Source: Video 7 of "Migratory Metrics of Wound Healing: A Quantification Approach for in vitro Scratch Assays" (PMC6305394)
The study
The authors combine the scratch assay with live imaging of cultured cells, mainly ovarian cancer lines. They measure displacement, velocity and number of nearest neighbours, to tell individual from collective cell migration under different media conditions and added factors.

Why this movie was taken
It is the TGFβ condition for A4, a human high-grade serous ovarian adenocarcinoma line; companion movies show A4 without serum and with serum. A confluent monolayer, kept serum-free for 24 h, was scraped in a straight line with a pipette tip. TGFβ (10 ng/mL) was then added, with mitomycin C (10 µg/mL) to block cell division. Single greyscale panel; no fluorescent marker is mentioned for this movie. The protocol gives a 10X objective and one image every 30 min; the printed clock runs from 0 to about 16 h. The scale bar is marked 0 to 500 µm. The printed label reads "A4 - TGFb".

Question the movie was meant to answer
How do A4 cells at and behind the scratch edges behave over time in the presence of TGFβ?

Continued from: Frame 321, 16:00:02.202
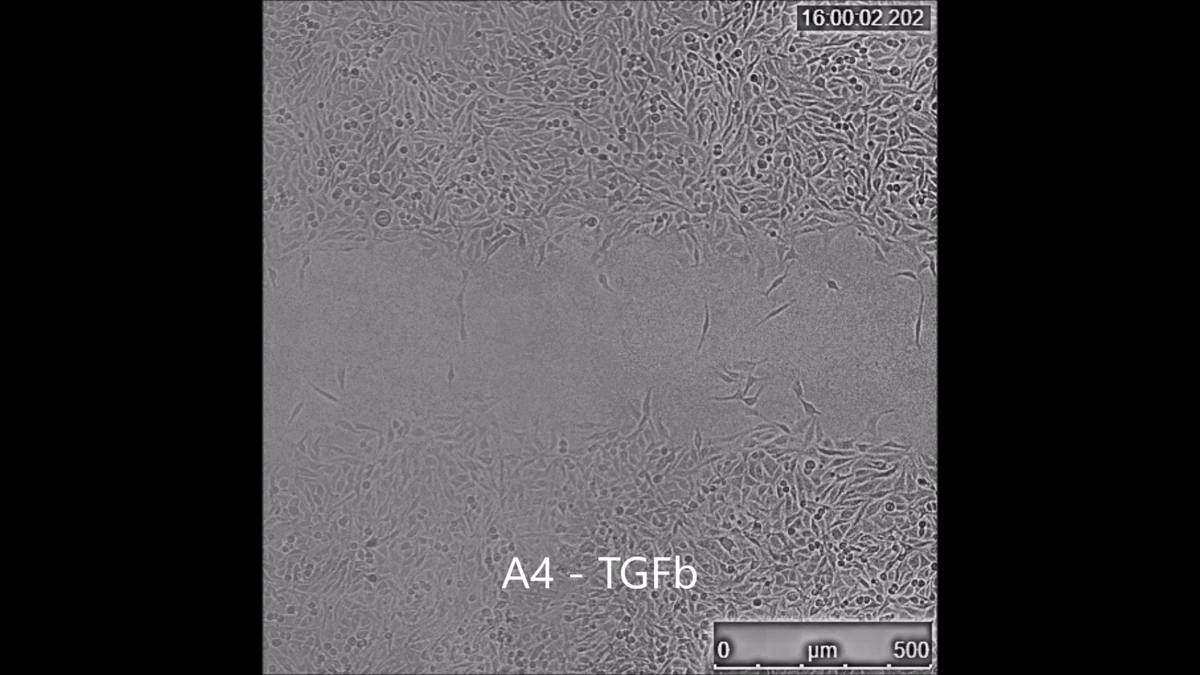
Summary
A scratch gives A4 cells a free edge, where they re-adhere, protrude and pull themselves out. At 0 h many margin cells are rounded; by 0:30 most have re-spread, and by 1:00 border cells point into the gap. The gap narrows from about 590 to 500–540 µm by 4:00, so much of the border advance is early and probably includes re-spreading. From about 3:30 spindle cells leave the crowd, some alone and some as end-to-end pairs. They then alternate between lengthening over held adhesions and shortening as they travel, clearest at 12:00–15:00, probably as Rac-driven protrusion and actomyosin contraction trade off against adhesion release. Their headings wander, and contacts form and break.

Meanwhile the borders creep, leaving about 440–465 µm between continuous borders at 16:00. Rounded cells become pairs from about 2:00 onward and some re-spread as migratory cells, so division probably adds to the front despite mitomycin C. Molecular steps are inferred; nothing here is labelled.

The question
In TGFβ, A4 edge cells mostly extend, retract and creep with the border, while a minority escape as spindles, pairs or loose files. Escape begins at 3:30–5:30, is established by 8:00–10:00, and leaves scattered cells across an open wound at 16:00. Cells behind the edges stay crowded and often spindle-shaped. They drift toward the gap at only 1–2 µm/h within about 100 µm of the border and show no net flow deeper in, so there is no coherent sheet advance.

The companion movies look very different. Without serum, also with mitomycin C, polygonal A4 cells move in as a sheet, with border flow of about 12–15 µm/h early on, and all but close a gap of about 450 µm by 10 h; with serum the gap is largely filled by 6 h. The TGFβ movie is thus the slowest to close and the most individual in its movement. This cannot be assigned to TGFβ with confidence: there is one movie per condition, the TGFβ gap is wider, and its cells are already spindle-shaped at 0 h while the others are rounder. In another serous ovarian line, NIH-OVCAR3, TGFβ stimulated migration while cells kept an epithelial shape and E-cadherin (PMC4180856), so slow closure is not a general TGFβ response.

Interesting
1. Pairing runs from about 2:00, when three neighbouring cells split together, to 16:00 despite mitomycin C, even in the isolated group. Cells past S phase or an incomplete block could explain it, and division would confound closure measurements. Confidence: high for division, low for cause. Test with EdU, phospho-histone H3 and mitomycin dose.

2. A leader and follower leave the lower front end to end, part at about 10:00–10:30, and later lengthen and shorten out of step. Contact may help cells leave, while the adhesion–contractility cycle looks cell-autonomous. Confidence: moderate, from few cells and 30-minute sampling. Test with faster imaging of paxillin and actin, traction microscopy, and ROCK or myosin inhibition.

3. An isolated group of four cells starts to spread within 30 minutes but barely disperses over 16 h, even as division and a cell from the sheet appear to add to it, while some sheet-derived cells travel far. Retained contacts or missing crowd cues might hold it. Confidence: low, one group. Test by seeding single cells and small clusters, with and without TGFβ or cadherin blockade.

